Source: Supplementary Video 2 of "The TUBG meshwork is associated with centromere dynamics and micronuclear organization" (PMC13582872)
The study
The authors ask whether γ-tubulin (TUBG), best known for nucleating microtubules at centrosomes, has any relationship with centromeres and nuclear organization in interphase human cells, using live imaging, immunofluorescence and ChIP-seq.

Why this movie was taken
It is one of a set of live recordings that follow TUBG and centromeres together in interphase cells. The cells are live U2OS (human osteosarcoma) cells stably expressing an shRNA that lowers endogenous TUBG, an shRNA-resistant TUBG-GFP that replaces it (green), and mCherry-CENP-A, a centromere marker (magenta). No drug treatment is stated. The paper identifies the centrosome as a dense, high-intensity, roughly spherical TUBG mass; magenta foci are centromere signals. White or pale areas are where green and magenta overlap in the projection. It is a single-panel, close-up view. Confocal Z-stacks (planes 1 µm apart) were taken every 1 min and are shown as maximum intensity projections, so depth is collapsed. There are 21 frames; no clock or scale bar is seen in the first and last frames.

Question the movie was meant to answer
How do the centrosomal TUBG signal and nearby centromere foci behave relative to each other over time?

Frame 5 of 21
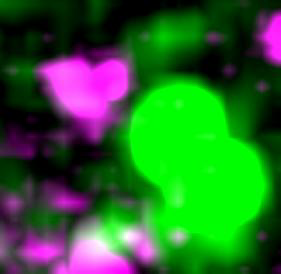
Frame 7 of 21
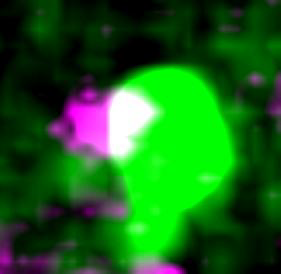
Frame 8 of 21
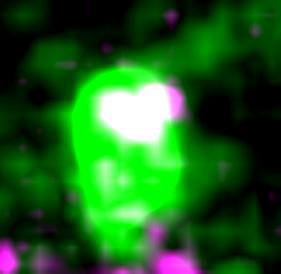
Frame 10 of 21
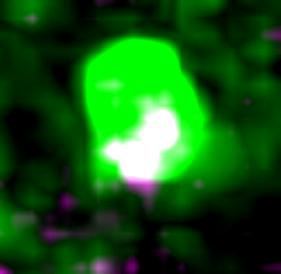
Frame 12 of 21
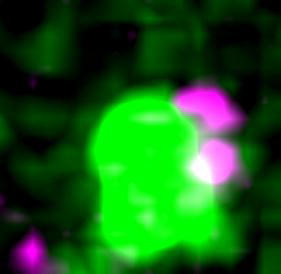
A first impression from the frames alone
A single CENP-A focus resolves into two while crossing the centrosome. Seen: the focus is one body in frames 1-4, notched or bilobed by frame 5, cleft within the TUBG outline in frames 9-11, and two separate foci from frame 12. The background describes no such change in interphase. Inference: two clustered centromeres part, or sister centromeres resolve, during a centrosome encounter. The first lobes are clear while a gap separates the focus from TUBG (frame 5), so TUBG overlap may accompany or help complete the opening but did not visibly start it. Unstacking in depth remains possible.

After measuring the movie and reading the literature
One centromere spot becomes two beside the centrosome
In one cell, a bright centromere spot passes over the centrosome in projection and comes out as two spots; the paper already reports this, and two neighbouring centromeres becoming distinguishable would explain it without any pull from the centrosome.

The tests that would decide the cause could not be run. There are no Z-stacks, no chromosome or cell-cycle markers, and no comparison of splitting near and far from the centrosome. The Fig. 4 image was also unavailable. What follows concerns one focus in one cell.

Seen: a single CENP-A body lies beside the centrosome, crosses its outline and emerges as two peaks. It is one body through frame 11 at every threshold tried. Its bright cores separate at frame 12, while a dimmer bridge persists until frame 15 and re-forms at the lowest threshold in frames 16-18. Separation grows from 31 pixels at frame 9 to 56 at frame 12 and 81 at frame 21, but narrows to 52-56 at frames 16-18.

The first reader's timing is half right. The notch and the gap from TUBG at frame 5 survive all four thresholds. But the focus already touched the outline in projection at frames 3 and 4. Deep overlap did not start the notch; earlier contact cannot be excluded.

Inferred: two neighbouring centromeres, unresolved at first, became distinguishable. The body is larger than either daughter, the lobe axis turns about 70 degrees as the gap opens, and the pair later draws together again. Several measurements weaken this. Daughter area falls short of the original at a high threshold and at frame 20, the daughters are unequal, and foci cut by the frame edge can exceed a daughter in size. Resolving sister centromeres, or a focus arriving from another plane, remain possible.

Video 1 contains a loosely similar case: one focus after leaving the centrosome at frame 22, two at 23, merged or elongated at 25, 27 and 28, two at 29. It shows that two-spot appearance can reverse away from TUBG. It is not a clean control, because the focus had just been on the centrosome and its area rose sharply at 23. That is 1 of 5 movies opened; the other four offered no comparable crossing in the frames viewed.

The paper already reports this event as "apparent separation of the centromeric signal into two foci" and disclaims causation. A reviewer requested its frequency and a comparison with centromeres away from centrosomes; the reply does not give a splitting rate. The nearest other paper I opened, PMC13099139, describes variable centromere clustering in human interphase. What is left is a small detail of timing. The observation is real and published, its cause is untested, and interest is low.

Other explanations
1. Sister centromeres of one replicated chromosome resolving: about 20%. For: one body becoming two. Against: unequal daughters and separation reaching 81 px, more than a daughter's length (49-56 px at frame 21). No cell-cycle marker or scale in the movie; untested.
2. TUBG/centrosome contact or force helps part the lobes: about 10%. For: contact in projection at frames 3-4 precedes the notch, and opening coincides with overlap in this movie; in Video 1 a pair also appears just after overlap. Against: the pair closes again during overlap at frames 16-18; the notch is seen during a gap; no depth information; the authors disclaim causation.
3. A second focus entering from another plane, or identity error at 1 min sampling: about 10%. For: 1 µm planes, projection, and the area jump in Video 1. Against: no newcomer is seen joining at frames 5-12.
Green bleed-through is unlikely: TUBG regions without a focus are dark in red.

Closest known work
PMC13582872 (opened): same movie, same event, called apparent separation. Left over and not found in the passages read: projected contact at frames 3-4, the notch at frame 5 during a gap, and the re-approach at frames 16-18. These are details of timing, not a new finding.
PMC13099139 (opened, passages): human interphase centromeres cluster variably, scored by spot count and clustering. Same: one spot may hold several centromeres (inference). Different: high-throughput screens, no centrosome crossing.
PMC13557081 (abstract only): architecture of interphase CENP-A; no splitting described in the abstract.
PMC7618776 (abstract only): fission yeast centromeres cluster at spindle pole bodies in G2; different organism and arrangement.

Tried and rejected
Two-Gaussian fits in frames 1-8: uninformative because of clipping. Pixel calibration from the power spectrum: no usable scale. My earlier statements that area is conserved, that daughters are about half each, that other foci are daughter-sized, and that Video 1 is a control away from the centrosome were too strong: high thresholds, frame 20, edge-cut foci and the pair's own history count against them. Untracked close pairs in Video 1 at 80-220 px from the centrosome show only that neighbours exist there; the detections fall from 27 to 9 with bleaching, so no rates are claimed. Whether Video 2 is a crop of Video 1 was not established.

